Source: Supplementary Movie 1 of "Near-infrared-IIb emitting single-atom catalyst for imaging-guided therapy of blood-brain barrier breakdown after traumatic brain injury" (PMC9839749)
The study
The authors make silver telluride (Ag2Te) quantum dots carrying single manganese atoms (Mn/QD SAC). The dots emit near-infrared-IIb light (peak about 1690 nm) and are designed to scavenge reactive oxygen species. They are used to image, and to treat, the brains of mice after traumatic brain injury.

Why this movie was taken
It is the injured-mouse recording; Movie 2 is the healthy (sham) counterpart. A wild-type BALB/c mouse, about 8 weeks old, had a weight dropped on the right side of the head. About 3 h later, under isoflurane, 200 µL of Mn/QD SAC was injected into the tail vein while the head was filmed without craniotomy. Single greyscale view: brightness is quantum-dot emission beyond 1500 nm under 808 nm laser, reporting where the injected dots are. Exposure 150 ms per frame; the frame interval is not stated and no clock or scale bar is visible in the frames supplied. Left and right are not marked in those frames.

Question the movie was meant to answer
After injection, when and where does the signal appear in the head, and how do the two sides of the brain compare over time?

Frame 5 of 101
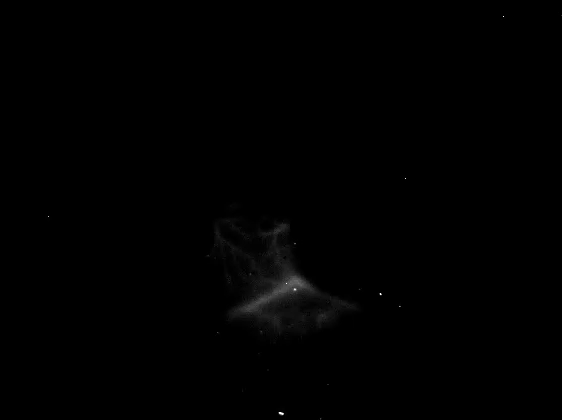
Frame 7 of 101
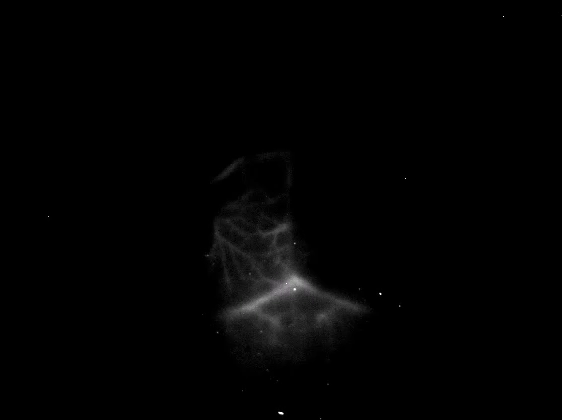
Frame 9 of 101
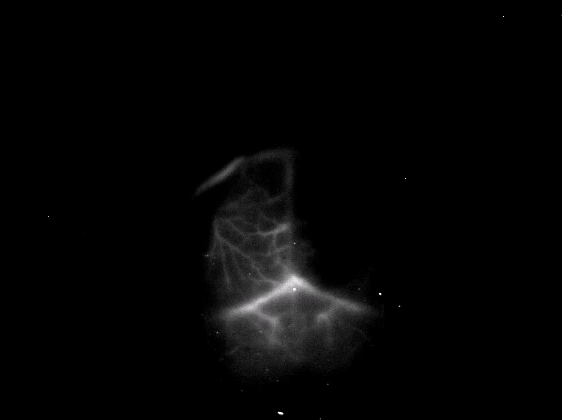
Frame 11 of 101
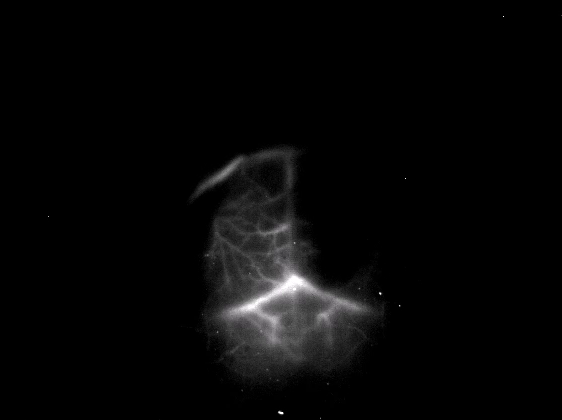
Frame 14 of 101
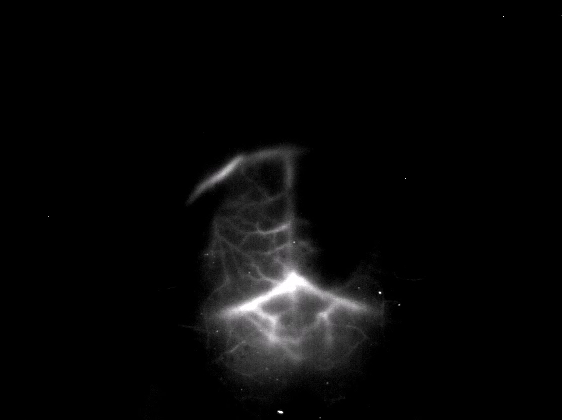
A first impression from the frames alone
The dark region follows the midline and the rear sinus rather than one arterial territory. Seen: the deficit stops close to the midline along its length and close to the transverse sinus behind, while tissue behind that sinus fills on both sides. Established: anterior, middle and posterior cerebral arteries supply different parts of the dorsal cortex and have collaterals between them, and bleeding under the skull's periosteum tends to be limited by sutures. Inference: a focal blow stopping flow in all these territories, yet ending at the midline, is less economical than a layer of blood or fluid under one parietal and frontal bone region, or swelling of the whole hemisphere. Water absorbs appreciably at the dots' emission wavelengths, so fluid could mask as well as blood. This would change the reading from lost perfusion to lost visibility.

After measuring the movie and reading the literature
Injured half of head goes completely dark
In one mouse filmed after a blow to the right of the head, almost no injected dye shows on that side, including the face, and the little light beside the midline arrives late; the black area cannot be read as lost blood flow alone because blood or fluid may hide part of it.

What cannot be tested comes first: nothing in this movie or in the parts of the paper I read measures flow or overlying blood independently, so the cause of the dark side is open, and the timing result rests on one injured mouse.

The dark side is real. A lateral right window stays at the display floor through frame 46 while the left reaches 45 grey levels; the sham mouse fills both sides. Because the movie is clipped at zero, the depth of the loss is a lower bound.

The first reader's outline is partly right. The dark zone begins at the midline in front and spares tissue behind the transverse sinus. Behind, its edge swings from 10-13 px to about 29-44 px from the midline, and a lateral patch ahead of the transverse sinus fills. That is an arc, and sutures are not visible. The reader missed that darkness extends into the face: the right snout and orbital vein region reaches 1.5% of the left, against 38% in sham. One parietal and frontal bone region would not cover that.

Is it lost flow or lost visibility? A still cover dims light but does not delay its peak. In 7 of 7 bands with measurable light, the right margin peaks 1.3-4.2 frames after left tissue; in sham 0 of 14 bands lag by more than half a frame. Dimmed, clipped copies of the left do not reproduce this. So a simple cover over the margin is unlikely. The late light may be sinus glow, venous filling or late collateral filling: a sinus curve fits best near the sinus, delayed tissue as well or better farther out. Small earlier patches on the right and two bands with shorter lags argue against a complete loss of early filling.

Farther out, the reader's caution stands. In front, the sinus glow looks cut off on the right, which would favour a cover, though near the floor. Supplementary Fig. 13 appears to show a bruise in 3 of 3 other mice five minutes after injury. Against a persistent opaque cover, the same side later glows with leaked dots, also in an excised brain.

The paper reports the black area as hypoperfusion. Its fourfold rate gap mostly repeats the brightness gap, since both curves seem scaled to the left (inference). Other closed-head studies find falls of about 10-15%, in milder models.

My judgement: mixed origin 50%, flow loss alone 30%, external cover alone 12%, pose or lighting 8%.

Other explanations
1. Lost perfusion alone (about 30%). For: late margin; later leakage on that side. Against: facial loss; all dorsal territories affected; I found no independent flow measure in the passages read.
2. Extracranial layer alone (about 12%). For: bruise photos, facial loss. Against: late kinetics not reproduced by dimming, sharp vein stubs right of the midline, superficial vessels over the rear part, so a layer there would lie beneath them.
3. Head roll, uneven laser or shadow (about 8%). For: sham rostral region is also asymmetric (right 5.8 vs left 23.5 at frame 101), and its snout too (38%). Against: near-equal light behind the transverse sinus and in the late lateral patch; recurrence in still figures.
A clot beneath the skull belongs to the mixed reading: it could block cortex and leave sinus glow. Untested.

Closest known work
Nearest: PMC9839749 (source, opened): the same dark side, read as hypoperfusion. Left as new: the facial loss, the arc-shaped edge, and the late margin in one mouse.
PMC12021043 (opened): NIR-II imaging; MCA occlusion leaves little signal in the affected MCA territory; sinus thrombosis also imaged. Same kind of dark area and of late collateral filling; differs in a known vessel block and no impact bruise.
PMC12782954 (opened): closed-head weight drop in mice; deep flow index 0.22 to 0.19 at 30 min, not significant, 0.24 at 2 h. Much smaller change.
PMC10605647 (opened): about 10% fall within 30 min of closed head injury.
My searches returned no paper on a haematoma hiding NIR-IIb brain signal; ten title-and-abstract searches do not prove absence.

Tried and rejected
Delayed sagittal sinus: peak 16 vs 13 at first, but row-wise lag 1.32 +/- 0.85 vs 0.61 +/- 1.18 frames does not separate; dropped. Sinus halo cut off in the front half: right 1.0 vs left 5.7 at 12 px and 0.2 vs 4.4 at 15 px; this favours a cover in front, but is near the display floor and mixed with left haze, so undecided. Front-half two-part fits on the right are poor (R2 0.57-0.89 at 6-15 px) and not relied on. The rear fit is weaker close to the sinus (R2 0.75 at 6 px). Early global drift estimates were unreliable; landmark and local registration used. Clipping as cause of the late timing: rejected. Suture overlay: not testable.

